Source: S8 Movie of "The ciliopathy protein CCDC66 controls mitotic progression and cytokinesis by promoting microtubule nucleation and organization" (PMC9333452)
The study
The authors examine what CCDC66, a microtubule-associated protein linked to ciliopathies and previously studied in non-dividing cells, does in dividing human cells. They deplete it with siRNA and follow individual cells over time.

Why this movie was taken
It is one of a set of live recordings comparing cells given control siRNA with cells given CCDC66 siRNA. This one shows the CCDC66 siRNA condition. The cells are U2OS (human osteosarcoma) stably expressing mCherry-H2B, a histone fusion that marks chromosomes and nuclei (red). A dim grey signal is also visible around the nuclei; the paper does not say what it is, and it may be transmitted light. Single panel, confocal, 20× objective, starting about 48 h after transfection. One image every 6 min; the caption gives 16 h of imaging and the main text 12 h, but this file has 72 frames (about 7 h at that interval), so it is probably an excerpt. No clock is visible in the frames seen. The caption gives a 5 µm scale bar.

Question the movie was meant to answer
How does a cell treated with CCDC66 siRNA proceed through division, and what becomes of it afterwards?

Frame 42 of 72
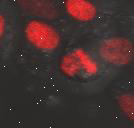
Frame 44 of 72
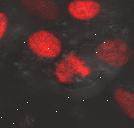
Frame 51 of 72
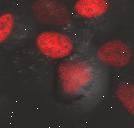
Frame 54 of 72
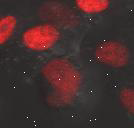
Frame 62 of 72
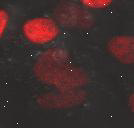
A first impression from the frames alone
V-shaped chromatin, then three clumps, then about three nuclear lobes: a possible tripolar division that failed. Seen: at frames 42-44 the H2B-marked chromatin forms two arms joined at one end with a notch between them. At frame 45 it is about three clumps, two close together and one blurred clump toward the dimmer neighbour. From frames 67-72 the nucleus shows an upper lobe, a side lobe and a separate lower part. Established: tripolar spindles give V- or Y-shaped plates and can segregate chromosomes into three unequal sets, often with failed cytokinesis. Inference: frame 45 may be the start of a tripolar anaphase, with the lobes inheriting its three sets. The notes mention a multipolar spindle but do not link clump number to lobe number. The link is weak because frames 46-51 are blurred and the masses cannot be tracked through them.

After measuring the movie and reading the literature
Chromosomes bend, briefly form three clumps, then re-merge
In one CCDC66-depleted cell, after about four hours in mitosis, the chromosomes form a bent two-armed mass, break into about three clumps for a single frame, come back together and end as a lobed two-part nuclear mass; whether the spindle had three poles cannot be seen.

Pole number could not be tested: this movie marks chromosomes only. The one link that could be tested, from three clumps to three lobes, came out against the claim.

The cell enters mitosis at frame 3, makes a plate by frame 7, loses it, and stays a ragged mass until frame 38. From frame 40 the chromatin condenses into two unequal arms with a notch; two maxima are measured in each of frames 41-44. Low solidity alone would not show this, since prometaphase at frame 4 is as low. At frame 45, about 252 min after mitotic entry, three clumps carry roughly 20, 49 and 25% of the signal. They exist in one frame, and the third fades under stricter smoothing. Frames 48-49 show two pieces, and by 51 there is one mass with one maximum. A cleft then opens, and the nucleus ends as an upper mass with a side bulge and a partly joined lower strip.

So the V and the brief clumps are real, while 'three lobes' is better described as two parts, one bulging. Inheritance of clumps by lobes is not supported: everything passes through a single mass, and the lower share drifts from 0.19 to about 0.3.

A V and three unequal clumps fit a three-poled spindle, and cytokinesis often fails after such divisions in other cells. A bent or tilted two-poled plate with a trailing clump fits about as well, and the next clear separation is into two. I put tripolar at about 40%. The sequence is seen in 1 of 1 followed cell here and in 0 of 5 other movies, which hold few selected cells. Nothing here shows that loss of CCDC66 caused it.

The authors print this cell in Fig 3A, Defect#1, including the V ('Shifted Division Plane', 234 min) and the clumps (252 min), and call the result binucleation. Searches of the text and responses found no tripolar or multipolar reading. The figure marks anaphase onset at 66 min, where the movie shows a single mass that does not separate for about three more hours; the cell may therefore be a late abnormal exit rather than a pure cytokinesis failure.

Delay followed by extra poles and exit in two or three masses is known. This is at most one further example. Tubulin and centrosome markers in late-exiting cells, with controls and rescue, would settle it.

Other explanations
The first three compete with tripolar (about 40%) and share the remainder with it.
1. Two-poled spindle with a bent or tilted plate and a trailing clump, then furrow regression (about 40%; closest to the authors' category). For: two pieces at 48-49, two-part end state, and the paper's tilt and lagging data in other cells. Against: strong notch and three clumps at 45. 
2. Exit without true anaphase, chromatin moved by cell-shape changes (about 15%). For: pieces re-merge within 2-3 frames; S6. Against: clear two-piece separation at 48-49. 
3. Imaging artefact making the third clump by overlap or focus (about 5%). For: it abuts the neighbour. Against: it is brighter than the neighbour and continues as an arm at 46-47. 
Separate questions: cohesion fatigue could be a cause of extra poles; early plate loss fits, sister chromatids are not visible, untested. Lobes from nuclear spreading or folding are likely (about 75%), because a single-mass stage precedes the cleft; against: the cleft could mark two sets kept apart but unresolved in projection.

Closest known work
Nearest: PMC3149067 (opened). Delayed mitosis scatters chromosomes and brings extra poles and disengaged centrioles; cells exit with chromatin in two or three masses. Same: delay, plate loss, exit in a few masses. Differs: HeLa and RPE1, other treatments, far longer delay (10-25 h), poles seen. 
PMC2719800 (opened): 40-67% of live CIN colorectal cells with multipolar segregation failed cytokinesis, none with bipolar. Differs: no CCDC66, no arrest. 
PMC2289843 (opened): tripolar metaphases with unequal segregation; poles marked. 
PMC9333452 (source, opened): same cell, read as shifted division plane and binucleation. 
Seen in searches only: PMC6073210, PMC6389942, PMC10602348. 
Left as new: only that one published CCDC66-depleted cell has a course that may belong to this known kind.

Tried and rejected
Clump-to-lobe tracking: fails, single maximum in the frames measured from 51 to 60. Matching clump shares (0.20/0.49/0.25) to the lower lobe share: drifts 0.19 to 0.31, hand-drawn cut. Automated solidity in other movies: picks the brightest object, saturated or merged in S3 and S6, so not used. Solidity at frames 10-11, 36-37, 67 and 69-72 includes neighbours or a bad seed. Boxed totals at 45, 48 and 49 include neighbour signal. Maxima at box edges in a check belong to neighbours. First script failed on an import. Furrows could not be counted in the dim grey channel.

